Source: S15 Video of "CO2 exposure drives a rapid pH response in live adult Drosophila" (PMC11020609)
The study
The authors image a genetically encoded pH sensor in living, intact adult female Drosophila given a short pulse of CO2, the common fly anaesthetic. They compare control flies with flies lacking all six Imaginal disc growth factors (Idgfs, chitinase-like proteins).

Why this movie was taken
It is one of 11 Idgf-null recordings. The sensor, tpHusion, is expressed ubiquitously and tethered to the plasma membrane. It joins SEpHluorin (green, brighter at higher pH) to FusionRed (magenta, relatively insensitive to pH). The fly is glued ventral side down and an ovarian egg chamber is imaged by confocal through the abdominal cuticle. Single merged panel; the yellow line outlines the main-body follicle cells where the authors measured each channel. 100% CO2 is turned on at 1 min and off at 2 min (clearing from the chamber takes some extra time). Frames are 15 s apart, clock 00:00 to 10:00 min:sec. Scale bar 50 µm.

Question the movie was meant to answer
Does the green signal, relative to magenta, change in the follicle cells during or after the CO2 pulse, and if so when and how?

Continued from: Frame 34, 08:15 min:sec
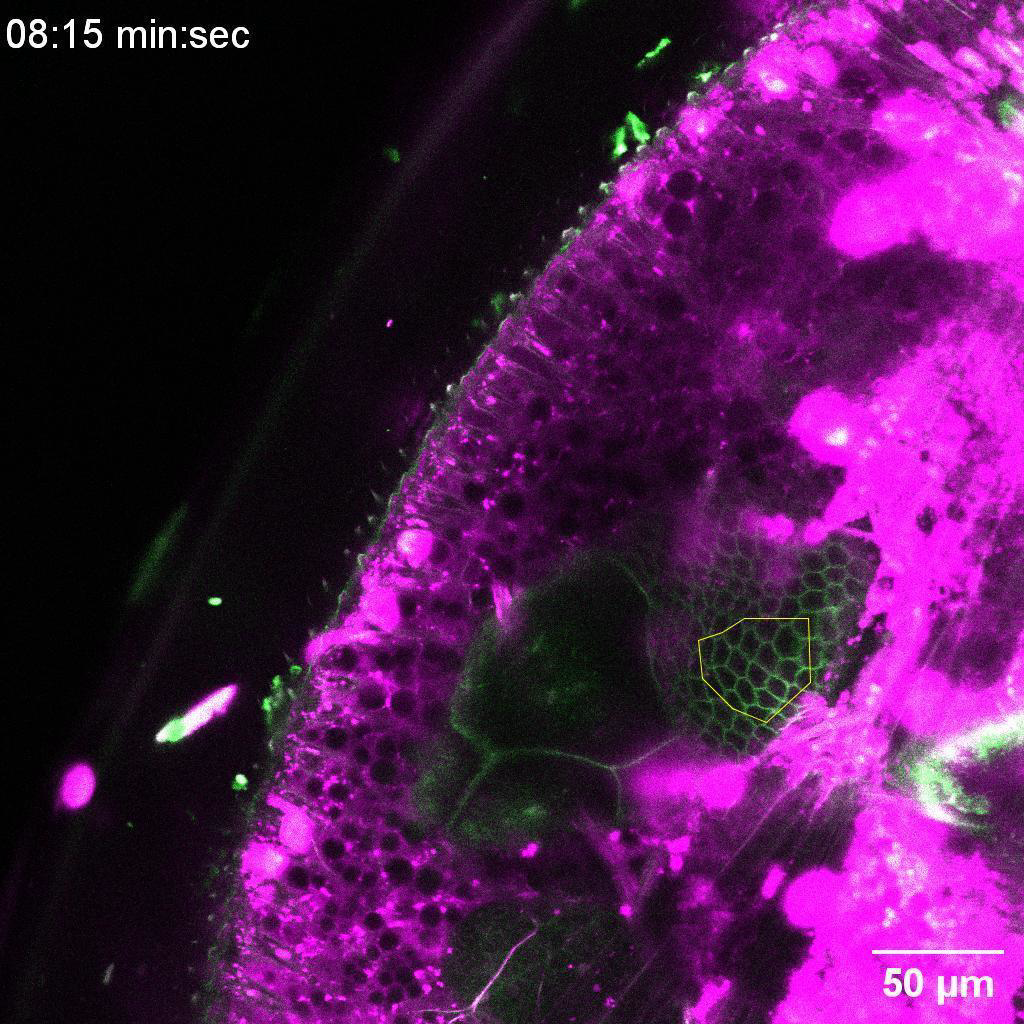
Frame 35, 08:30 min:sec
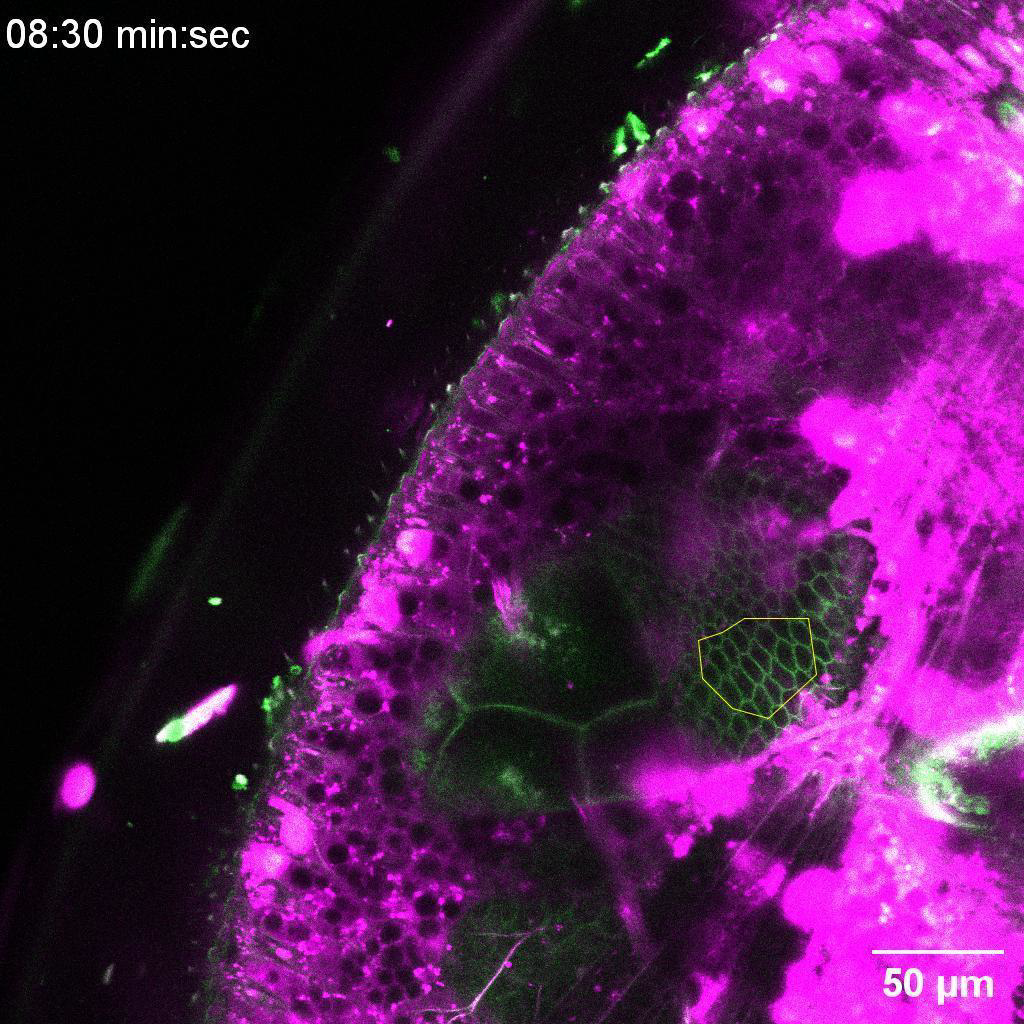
The follicle cells keep their recovered pH while the egg chamber is strained the other way, six and a half minutes after the gas was turned off. The rounder polygons of 08:15 are now longer, narrower and slanted, much as they were at 08:00, while SEpHluorin leads FusionRed along their borders about as before. This back-and-forth change within 30 s, with the mosaic still intact, favours repeated muscle pull and elastic recoil over cell rearrangement. The fibrous strands against the chamber's lower margin look more drawn out along it, so they may carry some of that pull.

The presumed nurse cells shift with the chamber: both junctions move, the curved border beside the follicle mosaic fades, and a lower border comes into view, as a tilt or new optical plane would produce. SEpHluorin still dominates these borders. Brighter SEpHluorin patches inside the outlines are probably membrane cut at a grazing angle, not local alkalinisation.

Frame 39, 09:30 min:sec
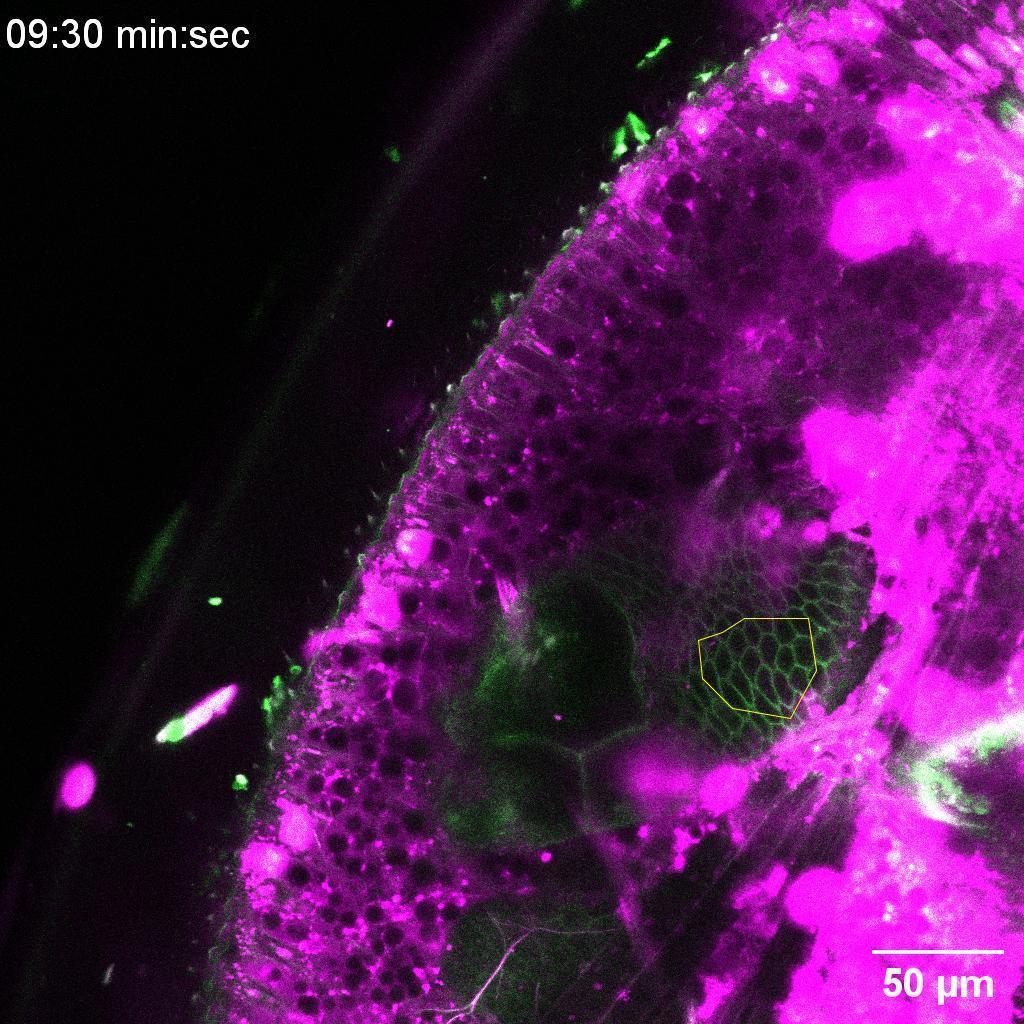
The follicle cells hold their recovered pH through this minute, seven and a half minutes after the gas was turned off. SEpHluorin leads FusionRed along their borders at every time point, with only small fluctuations, so neither a second acidification nor a further alkaline climb is visible. Membrane transport and buffering are probably just matching ordinary metabolic acid production, and the cells sustain this without Idgfs.

Movement is modest until 09:15, then the egg chamber shifts more abruptly by 09:30. The follicle cells stay packed, but a darker gap beside the muscle has widened since 08:30, so muscle and chamber do not move as one. The presumed nurse cells change most: their bright arched border fades, while rounded outlines and the curved border beside the follicle mosaic return. Because the follicle cells keep their signal and the remaining nurse-cell borders stay SEpHluorin-dominant, tilt or a new optical plane explains this better than germline acidification. Continuing muscle contraction is the likely driver.

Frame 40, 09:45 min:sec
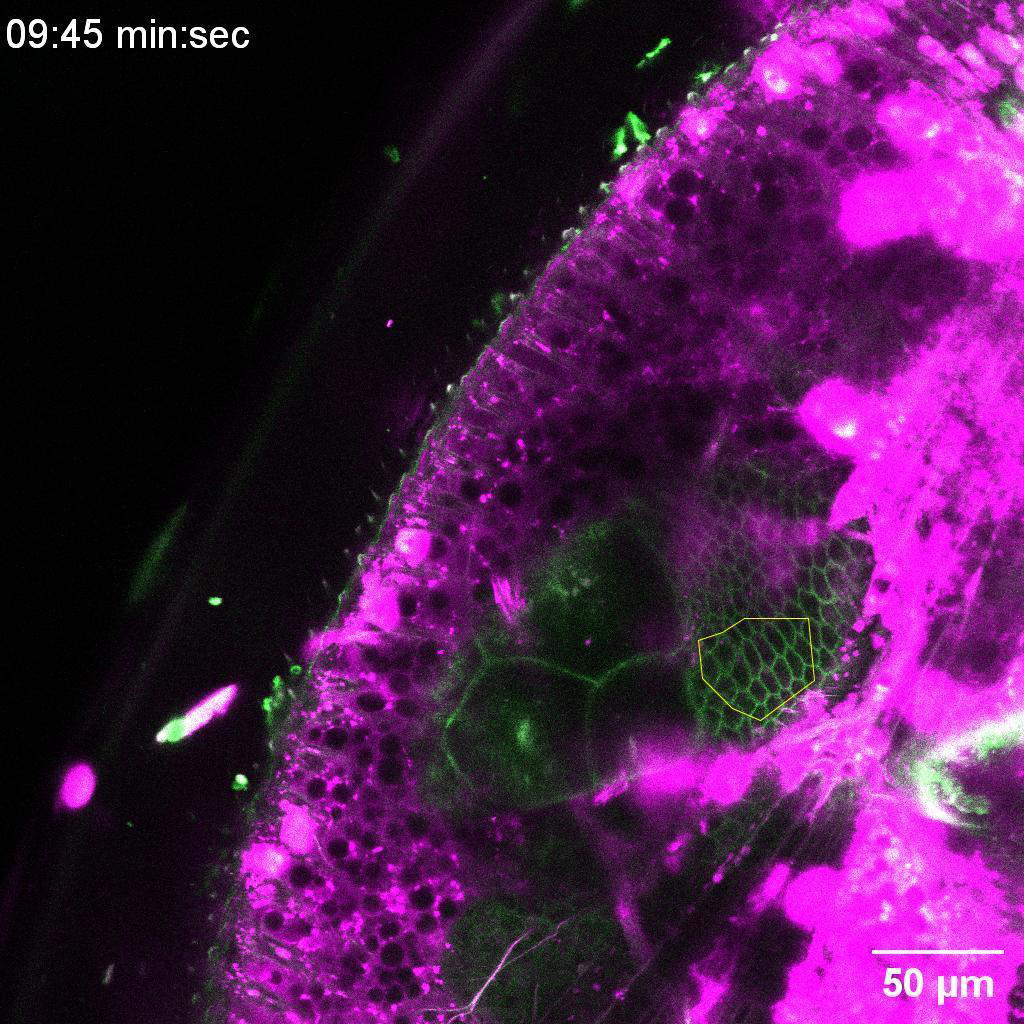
The follicle cells keep their recovered pH while the egg chamber makes one of its larger displacements. SEpHluorin leads FusionRed along their borders more strongly than at 09:30, with their ratio up by about 15%. Sharper focus alone should brighten both signals together, but a single time point, taken as the tissue slides into a different position, is weak evidence for a further rise in pH. The packed mosaic shows no sign of damage.

The presumed nurse cells move together by roughly 30 µm in 15 s: their three-way junction, the curved border beside the follicle mosaic and a small FusionRed spot all shift by about the same amount. The arched border that had faded by 09:30 is distinct again, supporting the earlier view that it had left the focal plane. The neighbouring chamber with the possible trachea hardly moves, so the pull is probably local, perhaps from contracting ovarian muscle, rather than from the whole abdomen.

The follicle epithelium has probably slid too, so the outline may now hold partly different cells. Their SEpHluorin lead suggests that recovery is shared across the epithelium.

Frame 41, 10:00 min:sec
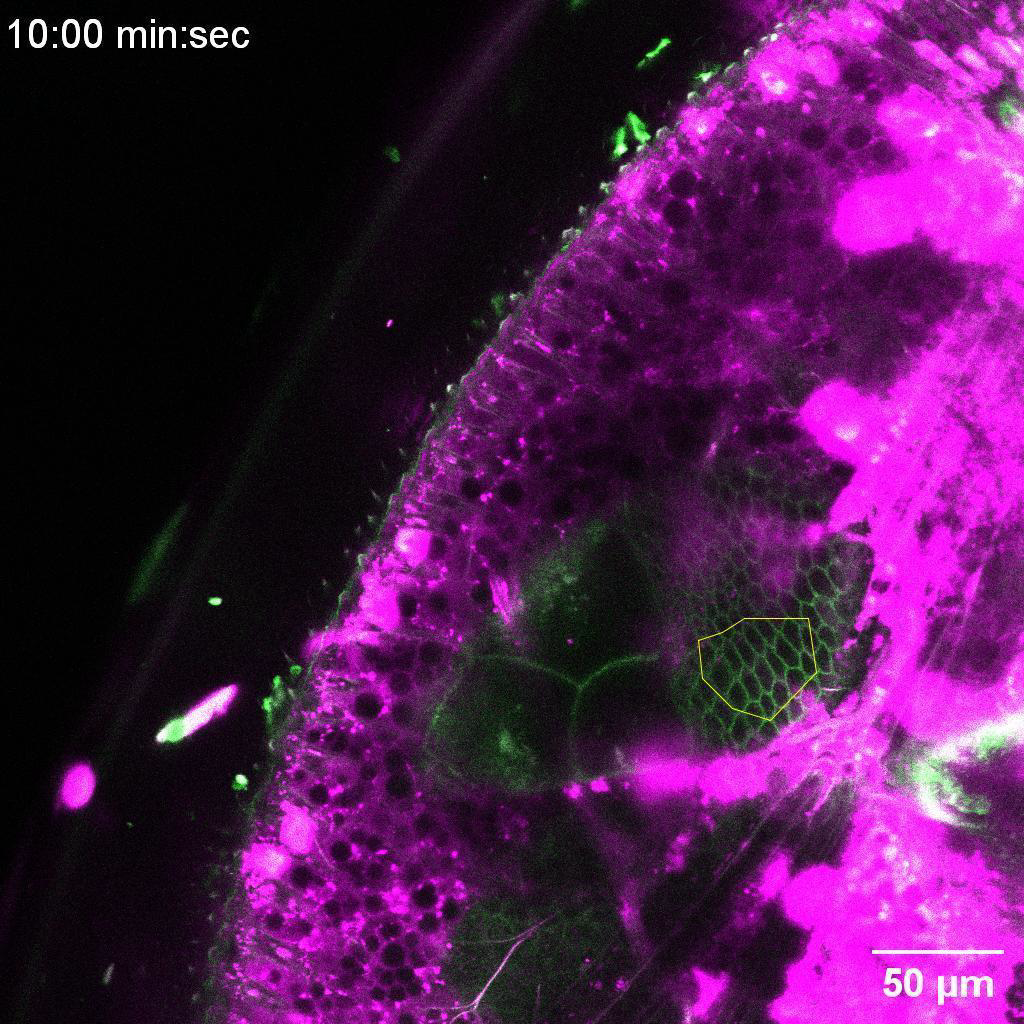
The follicle cells end the recording with their recovered pH intact, eight minutes after the gas was turned off. SEpHluorin still clearly leads FusionRed along their borders, slightly less than at 09:45. Across the movie, these cells acidified within about 45 s of CO2 onset, began recovering by 02:30, regained their pre-CO2 ratio by about 04:15, and levelled off by about 05:30. That fits a rapid, reversible carbonic-acid load, cleared by CO2 washout with probable help from acid-base transport. The final ratio is about a fifth above its starting level, but mainly because FusionRed is lower, so a mild overshoot is possible rather than proven. Idgfs are not essential for this reversal, but whether its size and rate are normal needs controls.

The egg chamber still moves, though less than before. The presumed nurse-cell junction and the FusionRed spot slide together by roughly 6–7 µm toward the cuticle, and the curved border beside the mosaic fades, probably leaving focus. The outlined follicle cells look slightly larger and more stretched but remain packed, so ovarian muscle is probably still straining an intact epithelium.

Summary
Follicle cells turn CO2 into a fast, reversible acid load. CO2 from the tracheae crosses membranes and hydrates to protons and bicarbonate, and SEpHluorin reports the resulting fall in pH against FusionRed. In this Idgf-null female, follicle membranes held a SEpHluorin-dominated signal from 00:00 to 01:00. They began acidifying by 01:15, and by 01:45 the SEpHluorin/FusionRed ratio had dropped to about 40% of its starting value, with FusionRed clearly ahead. It stayed at that floor through 02:15, since residual CO2 probably kept feeding hydration. Recovery began by 02:30, was half complete by about 03:15, regained the starting ratio by about 04:15 and was level by about 05:30, then held to 10:00. CO2 washout probably set much of the pace, with acid-base transport and buffering helping. Presumed nurse cells and a neighbouring follicle epithelium recovered in step. The egg chamber moved repeatedly, especially after 05:00, probably under muscle pull, and its follicle cells deformed and regained shape without visible damage.

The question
Yes: SEpHluorin falls relative to FusionRed in the follicle cells during the pulse and returns after it. The movie answers this clearly for direction and timing. Compare 01:00 with 01:15–01:45 for the fall, 02:15 for the acidified state, and 02:30–04:30 for recovery. Whether pH overshoots is answered only partly. From 05:30 the ratio averages about 15–20% above baseline, but SEpHluorin itself only regains its starting strength while FusionRed stays about 15% lower, so a changed optical plane could contribute. Reversal does not require Idgfs. Against two control recordings (S1, S3), this null fly fell less far (about 40% of its starting ratio, against about 20% and 33%) and recovered sooner: controls were half recovered only at about 04:00 and 05:15, and regained their starting ratio after 07:00. A second null (S2) resembled this one, with half recovery at about 03:00. That suggests faster recovery without Idgfs, but four flies cannot establish it, and gas clearance may differ between recordings.

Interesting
1. Presumed nurse cells lose and regain SEpHluorin alongside the follicle cells, so CO2 may load soma and germline together. Borders drift out of focus here, but well-focused nurse cells in the controls S1 and S3 also lose their SEpHluorin lead during CO2 and regain it, so I am fairly confident of both phases. A germline-only sensor could test this further.

2. The abdominal wall's edge lies about 4–7 µm further outward from about 01:45 and drifts back over the following minutes. Relaxation or swelling of the abdomen under CO2 is possible. However, debris outside the fly dims by up to about a quarter and shifts about 1 µm over the same period, so the focal plane itself probably changed, and a curved abdomen cut at another depth would look displaced. Confidence that the fly's shape changed is low. Z-stacks, and nitrogen as a comparison gas, could separate focus, anaesthesia and hypoxia.

3. FusionRed-rich spots stand out among follicle cells, most numerous from 02:15 to about 03:15 and scarce after 05:00. They could be acidic endosomes or lysosomes, but they come and go with the change of focal plane and with membrane dimming, so they are more likely revealed than newly made. Confidence is low; a lysosome marker, z-stacks and blocking the V-ATPase would test it.

